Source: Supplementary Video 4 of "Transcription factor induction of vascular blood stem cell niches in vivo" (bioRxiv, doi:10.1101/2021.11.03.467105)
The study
The authors ask which transcription factors control the gene programme of the endothelial cells that form the niche for blood stem and progenitor cells in the tail of the zebrafish embryo (the caudal hematopoietic tissue, CHT). They overexpress candidate factors in living embryos and follow a niche endothelial reporter.

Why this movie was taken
It follows individual reporter-positive cells in an embryo injected at the one-cell stage with plasmids for ETV2, SOX7 and Nr2f2 under the ubiquitous ubi promoter. Green is the transgene mrc1a 125bp:GFP, in which a short mrc1a enhancer drives GFP; in uninjected stable lines its expression is normally in CHT endothelial cells. The grey background shows the embryo's tissue (probably transmitted light; not stated). The red arrow marks GFP-positive, muscle-shaped cells within a somite. Single panel, live time-lapse, one frame every 12 min for about 12 h. No clock is printed, and the embryo's age and orientation are not stated. Scale bar 50 µm.

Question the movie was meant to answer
How do the marked GFP-positive cells in the somite behave over time, in shape, arrangement and position?

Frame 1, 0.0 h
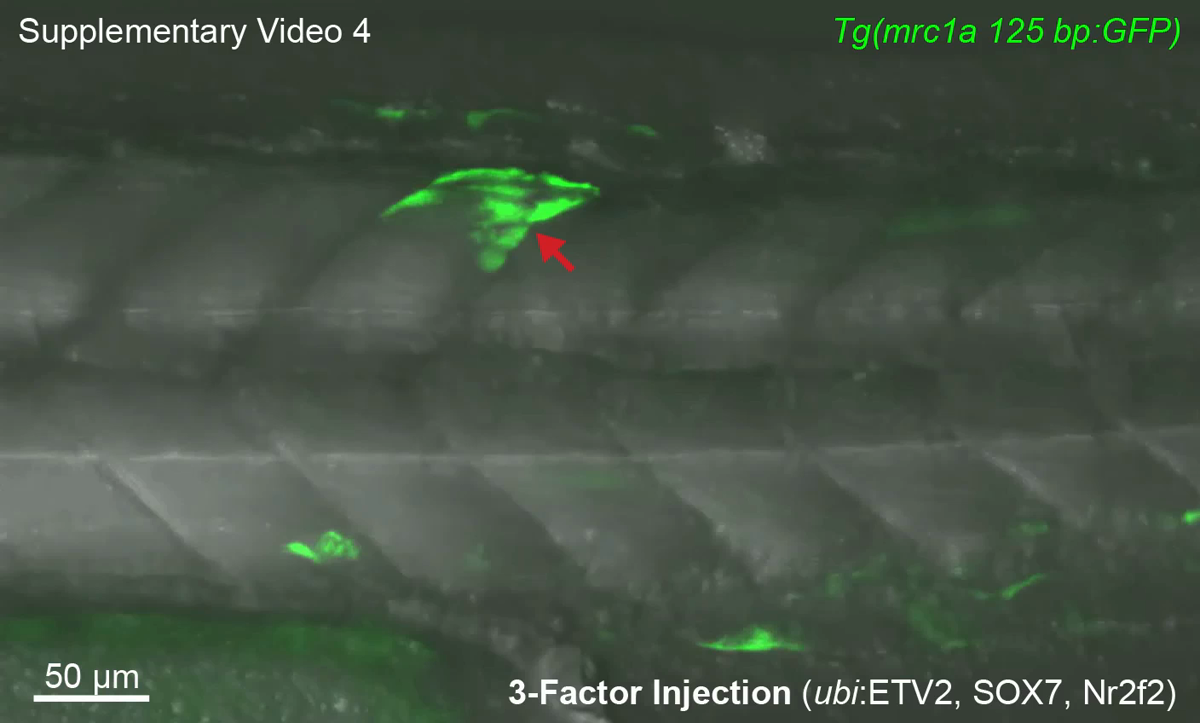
This is the trunk–tail of a living zebrafish embryo, probably with the head to the left, since the somite chevrons point that way and the yolk extension ends on that side. The notochord runs along the middle, flanked by segmented muscle whose fibres normally span each somite from boundary to boundary. Below the somites, behind the yolk extension, lies the CHT, where venous endothelial cells shelter blood stem and progenitor cells. The 125 bp mrc1a enhancer normally reports that endothelium.

From other work, ETV2 is an ETS factor that can impose endothelial fate, SOX7 is an endothelial SoxF factor, and Nr2f2 promotes venous identity. Plasmid injection is mosaic, so scattered cells of any lineage may receive them. The experiment asks whether these cells only switch on the enhancer or also start behaving like endothelium.

The enhancer is already active outside the niche. In one dorsal somite, a cluster of strongly GFP-positive cells includes elongated, tapered profiles stretched along the body axis like muscle fibres, together spanning about 95 µm, while shorter, rounder cells sit at its ventral end. Their shape suggests muscle origin, though lineage is not marked. Other positive cells lie in a ventral somite, dorsal to the muscle, and in the ventral tail, where some are probably normal CHT endothelium.

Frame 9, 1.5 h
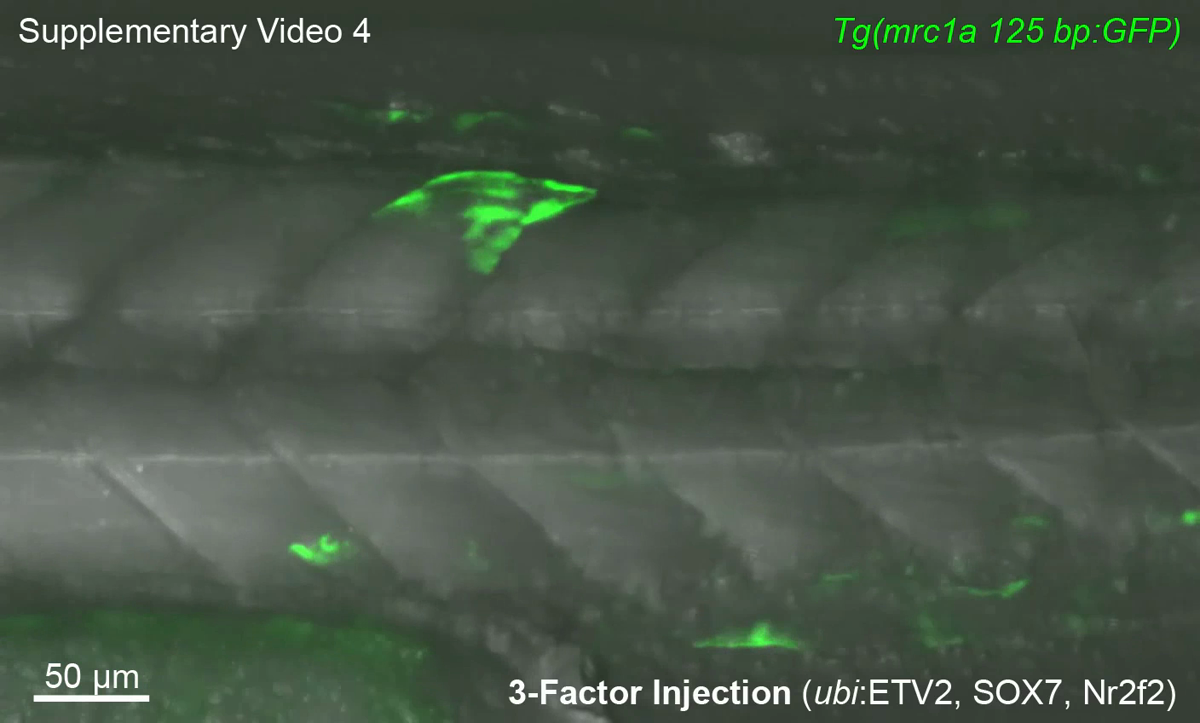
The muscle-shaped cells in the dorsal somite hold their place while the short cells below them begin to remodel. The tapered ends stay where they were, the cluster still spans about 95 µm, and the tapered cells keep their width and GFP, as expected if they remain attached at the somite boundaries. The shorter cells carry a ragged anterior edge of small processes, clearest at about 0.8 h. By 1.5 h most of this fringe has gone and the bright short cell above it has broadened anteriorly, so the processes were probably drawn back into that cell, although overlapping cells cannot be separated here. The lowest cell changes little.

The cells in the ventral somite change faster. A ring-like cell there shrinks to a small crescent by 1.3–1.5 h, and together the cells shorten from about 32 to 26 µm, consistent with active shape change, but also with rounding or damage. Strong GFP persists, so the reporter is on before any clear endothelial behaviour; no cell has yet left its somite.

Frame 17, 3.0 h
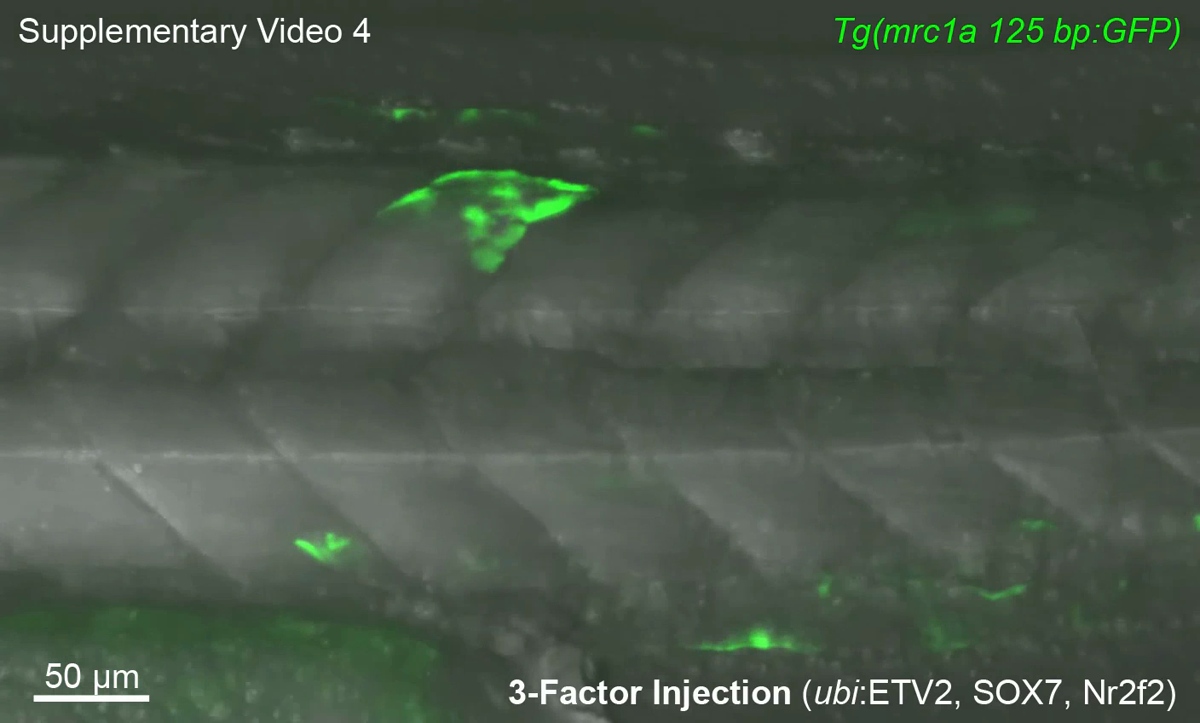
One of the shorter cells in the middle of the dorsal cluster probably divides. Its GFP-positive body gathers into a compact, brighter mass by 1.7 h, is replaced by two similar rounded bodies side by side along the body axis at 2.1 h, and by 2.3 h these have dimmed and become irregular again. Rounding, splitting and respreading within about 40 min fits mitosis, since rounding thickens the cytoplasm and concentrates GFP. Without a nuclear marker, two overlapping cells pulling apart remains possible. Differentiated muscle fibres are normally post-mitotic, so a division would suggest that this cell is a progenitor, was never a mature fibre, or has been reprogrammed. In normal zebrafish, muscle progenitors of the external cell layer divide mainly along the boundaries between somites (PMC6632013), and the short cells appear to lie close to the posterior boundary.

The two bodies then part. The anterior one stays compact, while the posterior one flattens to a thin bar by 2.3 h and by 3.0 h is drawn up against the neighbouring tapered cell, leaving a GFP-negative gap between them. The long tapered cells keep their ends and the roughly 95 µm span. The ventral somite cells settle into a small V-shaped pair of arms without moving away, and their persistence argues against rapid death.

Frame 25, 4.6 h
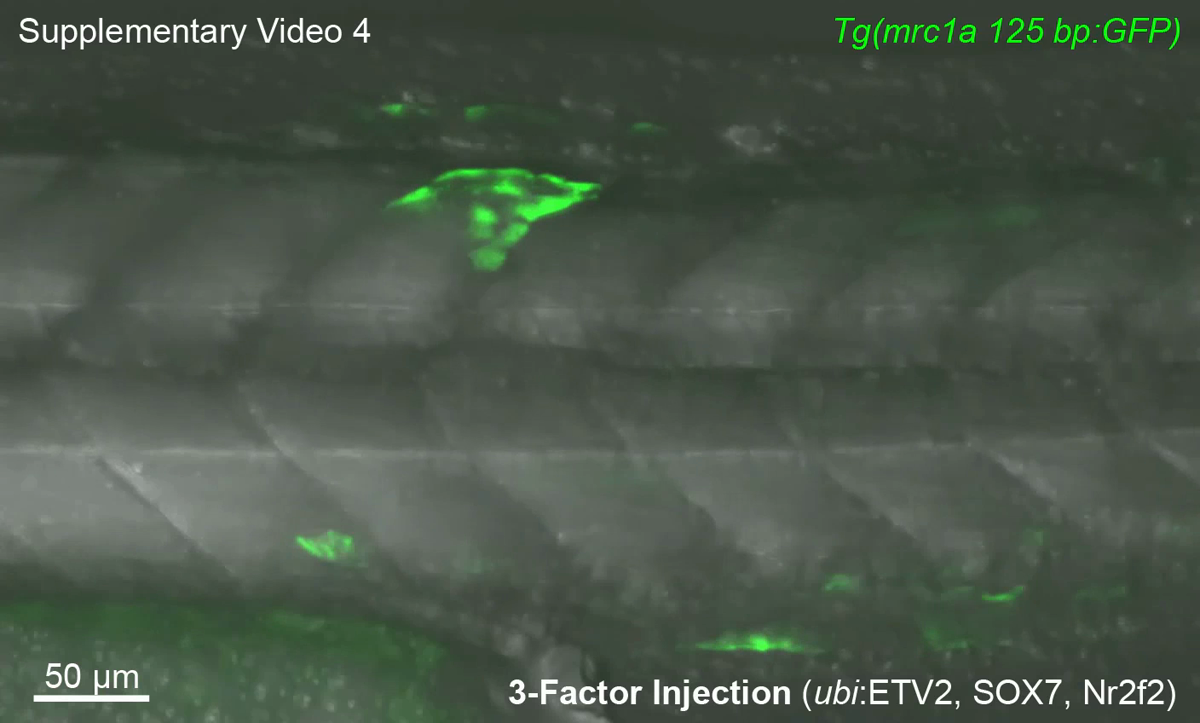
The ventral somite cells change most clearly, probably by flattening on the spot. They keep the small V until about 4.0 h. A thin process extends posteriorly from its base at 4.2 h, by 4.4 h the posterior arm opens into a loop and the notch fills, and by 4.6 h the cells form a mottled patch. The patch is hardly longer than before, about 25 µm, and covers only about 8% more area, while its brightest GFP falls by roughly a quarter between 3.4 and 4.6 h. Cytoplasm thinning between the arms would explain this, as would an overlapping cell turning, or the cells moving slightly out of focus. The patchy GFP could also mean vacuoles or early fragmentation, so whether the patch stays intact will matter.

The dorsal cluster remodels slowly. The lowest cell widens from about 15 to 17 µm with unchanged GFP, and a clearer gap opens above it, suggesting weaker contact with the cells there, though it has not detached. The posterior product of the probable division remains drawn up against the tapered cell, so the space between the two products stays open. No new division is visible. The long tapered cells keep their span and strong GFP, so several hours of reporter activity have not released them from their apparent anchorage. None of these cells leaves its somite.

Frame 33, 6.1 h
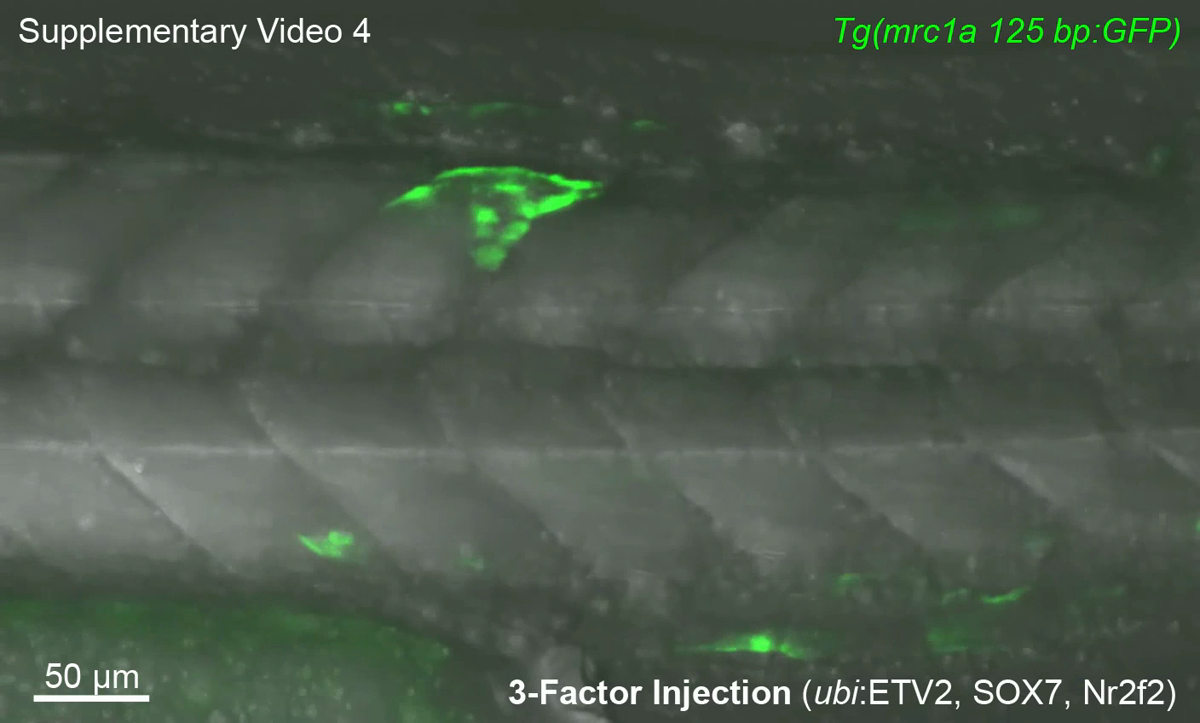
The ventral somite cells do not keep the flattened shape they had at 4.6 h. They draw in slightly within about 15–30 min: the mottled patch narrows and its notch reopens by 4.8 h, and from 5.3 h a compact, brighter posterior body remains with a short anterior arm. This suggests extension and retraction, probably driven by actin, without net migration. The cells stay together, which weakens the earlier idea of fragmentation, although rotation of overlapping cells could still contribute. Their GFP does decline, to about 60% of its starting total by 6.1 h, while the dorsal cluster keeps about 90%. General bleaching therefore cannot explain it; the cells may be sinking out of focus or losing reporter.

The dorsal cluster changes more slowly. The weak stretch in its dorsal edge brightens by 5.3 h, so the edge now looks like one thin, continuous strand, and the short cells below form a beaded row with clearer gaps. The cells may be thinning while keeping a few contacts, giving a more net-like arrangement, but the change is small enough for focus to play a part. The tapered ends still hold the original span, no further division is evident, and no cell leaves its somite.

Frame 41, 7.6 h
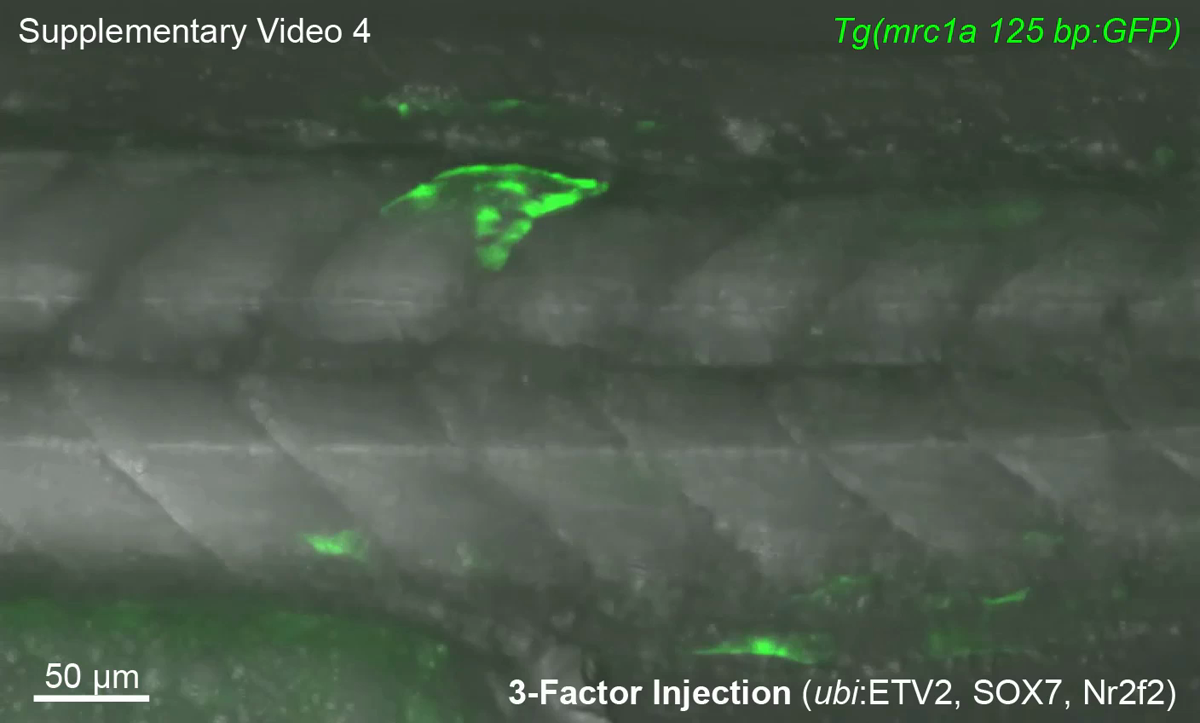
The ventral somite cells draw into a simpler form without leaving their site. The notch between the short anterior arm and the posterior body stays sharp until about 7.0 h, becomes shallower from 7.2 h, and by 7.6 h the brightest part is a low wedge. The upper posterior part of the cells meanwhile fades to a faint, broad sheet. One cell may be flattening along its neighbour, or two overlapping cells may be realigning. Their GFP is now about half its starting total and their edges are softer, while the surrounding muscle is as sharp as before, so these cells may be sinking deeper than the imaged plane. Continued shape change in place is still the simplest reading, but part of the smoother outline may come from depth.

The dorsal cluster is nearly static. Its tapered ends and continuous dorsal strand persist, while the short cells beneath become slightly more angular and a small notch sets off the blunt anterior end of the posterior tapered cell, where the posterior product of the probable division had come to rest. No division or exit from the somite is evident. The net-like arrangement seen at 6.1 h has therefore lasted another 1.5 h, which makes a passing focus shift less likely as its cause but does not show that these cells form vessels.

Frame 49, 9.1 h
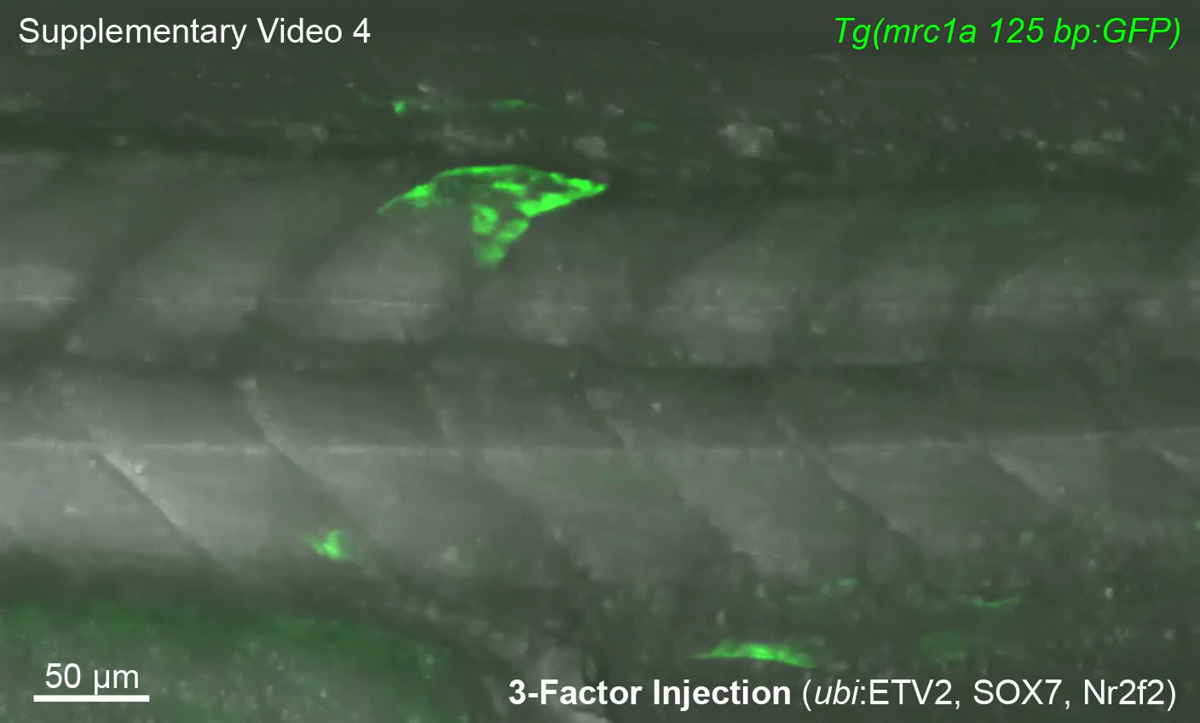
The ventral somite cells shorten again along the body axis. The low wedge of 7.6 h gains a dorsal point by about 8.2 h. Its posterior part then fades and pulls in, leaving a small upright body with a short anterior extension by 9.0–9.1 h, about 17 µm long compared with 21 µm. A protrusion extending dorsally while another retracts would explain this, though cells tilting or sinking out of focus could mimic much of it. The site stays the same, so repeated shape change has still not become migration.

The dorsal cluster refines its net-like arrangement. The compact anterior product of the probable division loses its bright cap, looks mottled at about 8.8 h and has a dark centre by 9.0–9.1 h, becoming ring-like. In muscle fibres converted by Etv2 alone, large vacuoles appear as the cells change shape (PMC3708712), so a vacuole that excludes GFP is one explanation; cytoplasm thinning around unlabelled muscle or a nucleus is another, and neither shows a vessel lumen. GFP-positive strands still enclose small gaps toward the posterior tip. The tapered ends remain in place, and no division or departure is visible.

In the ventral tail, a probable CHT endothelial cell flattens: its bright central bulge shrinks, a thin sheet spreads at its anterior end, and it lengthens from about 46 to 52 µm.

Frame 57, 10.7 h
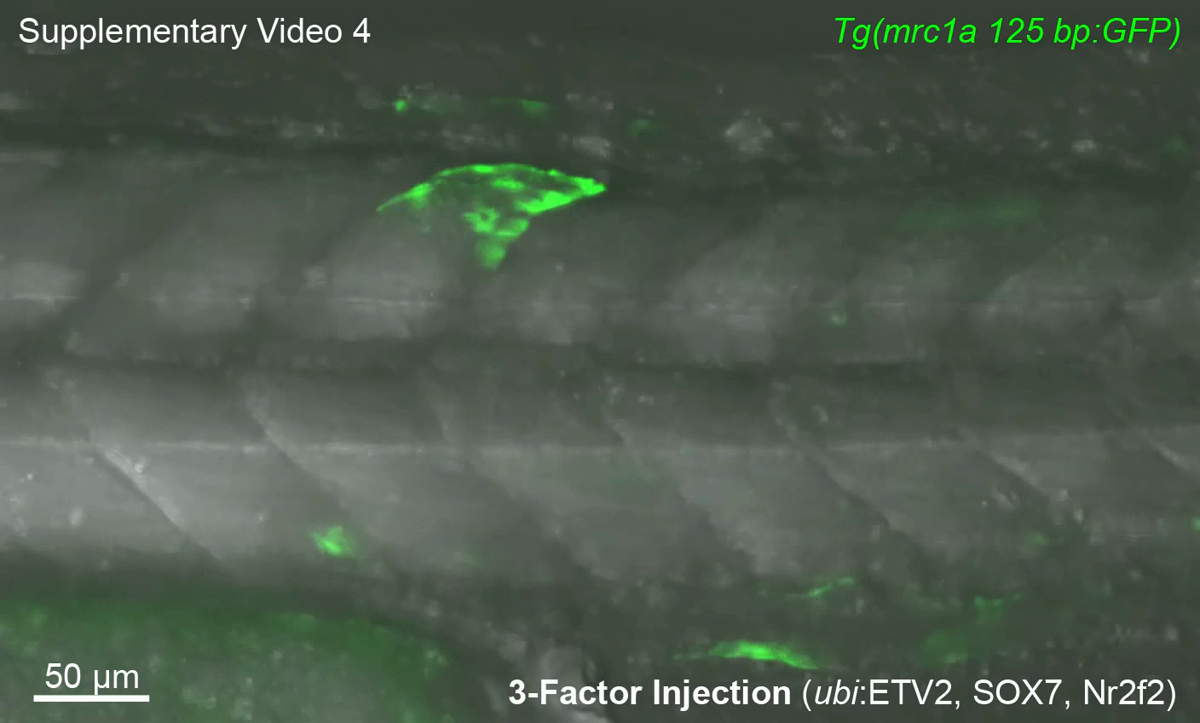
The dorsal cluster keeps remodelling with little change in overall outline. The ring-like short cell opens briefly into a U at about 9.9 h, then is closed again and keeps its dark centre through 10.7 h, while a short process grows from its anterior side. A persistent dark centre fits a vacuole or a GFP-poor nucleus at least as well as retracting cytoplasm. The short cell behind and below it also changes: its GFP concentrates along its ventral edge to give a crescent, and by about 10.3 h the gap between the two cells has closed, so they now appear to touch. The lowest cell becomes smoother but stays joined to the row. The tapered ends keep their positions and strong GFP, so the net-like rearrangement still occurs without release from the somite.

The ventral somite cells lose most of their anterior extension and round into a compact body by about 9.9 h. A faint anterior taper returns by 10.7 h, but the body keeps a length near 17 µm and does not migrate.

In the ventral tail, the probable CHT endothelial cell stays flattened and about 50 µm long, with a broad, thin sheet at its anterior end, so its spreading is maintained.

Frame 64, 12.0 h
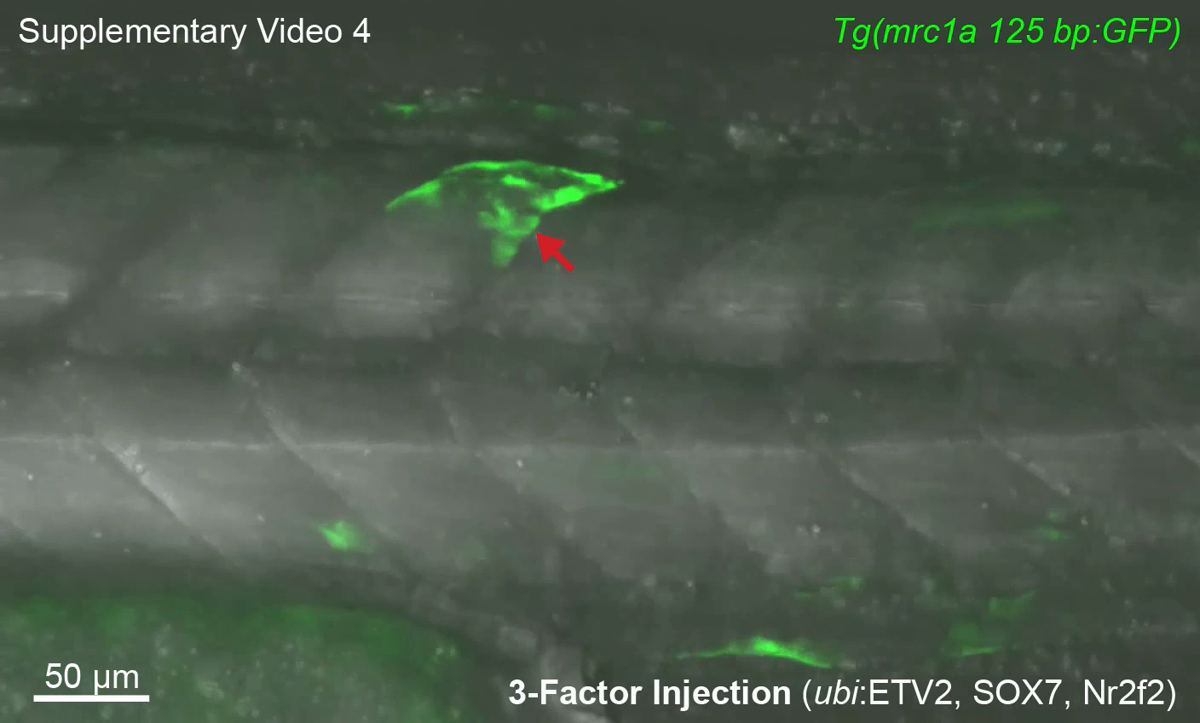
The dorsal somite cells keep rearranging locally, and after 12 h they are still in their somite. The ring-like short cell keeps its dark centre until about 11.4 h; from 11.6 h its dorsal rim opens and by 12.0 h it is a small branched shape. The neighbouring crescent becomes a cup whose rim joins it, and the lowest cell narrows to a paler body about 12 µm wide. Cytoplasm is probably retracting and spreading along neighbours, although the tissue also shifts over these last frames, so focus and overlap in depth could contribute. The long tapered cells stay stretched between about the same sites. The cluster now spans about 103 µm; the muscle around it also lengthens, by about 4 µm over this distance since the start, so growth could account for roughly half of the gain.

The compact ventral somite body regains a short anterior taper but stays in place. In the ventral tail, the anterior sheet of the probable CHT endothelial cell collapses to a thin process and its central bulge rises again.

Over the movie, muscle-shaped cells sustain strong enhancer activity and become more net-like without migrating. This fits partial reprogramming: with Etv2 alone, muscle fibres also vacuolate and extend processes before forming a network (PMC3708712). Neither a completed fate change nor a vessel is shown here, and this movie has no control cells for comparison.

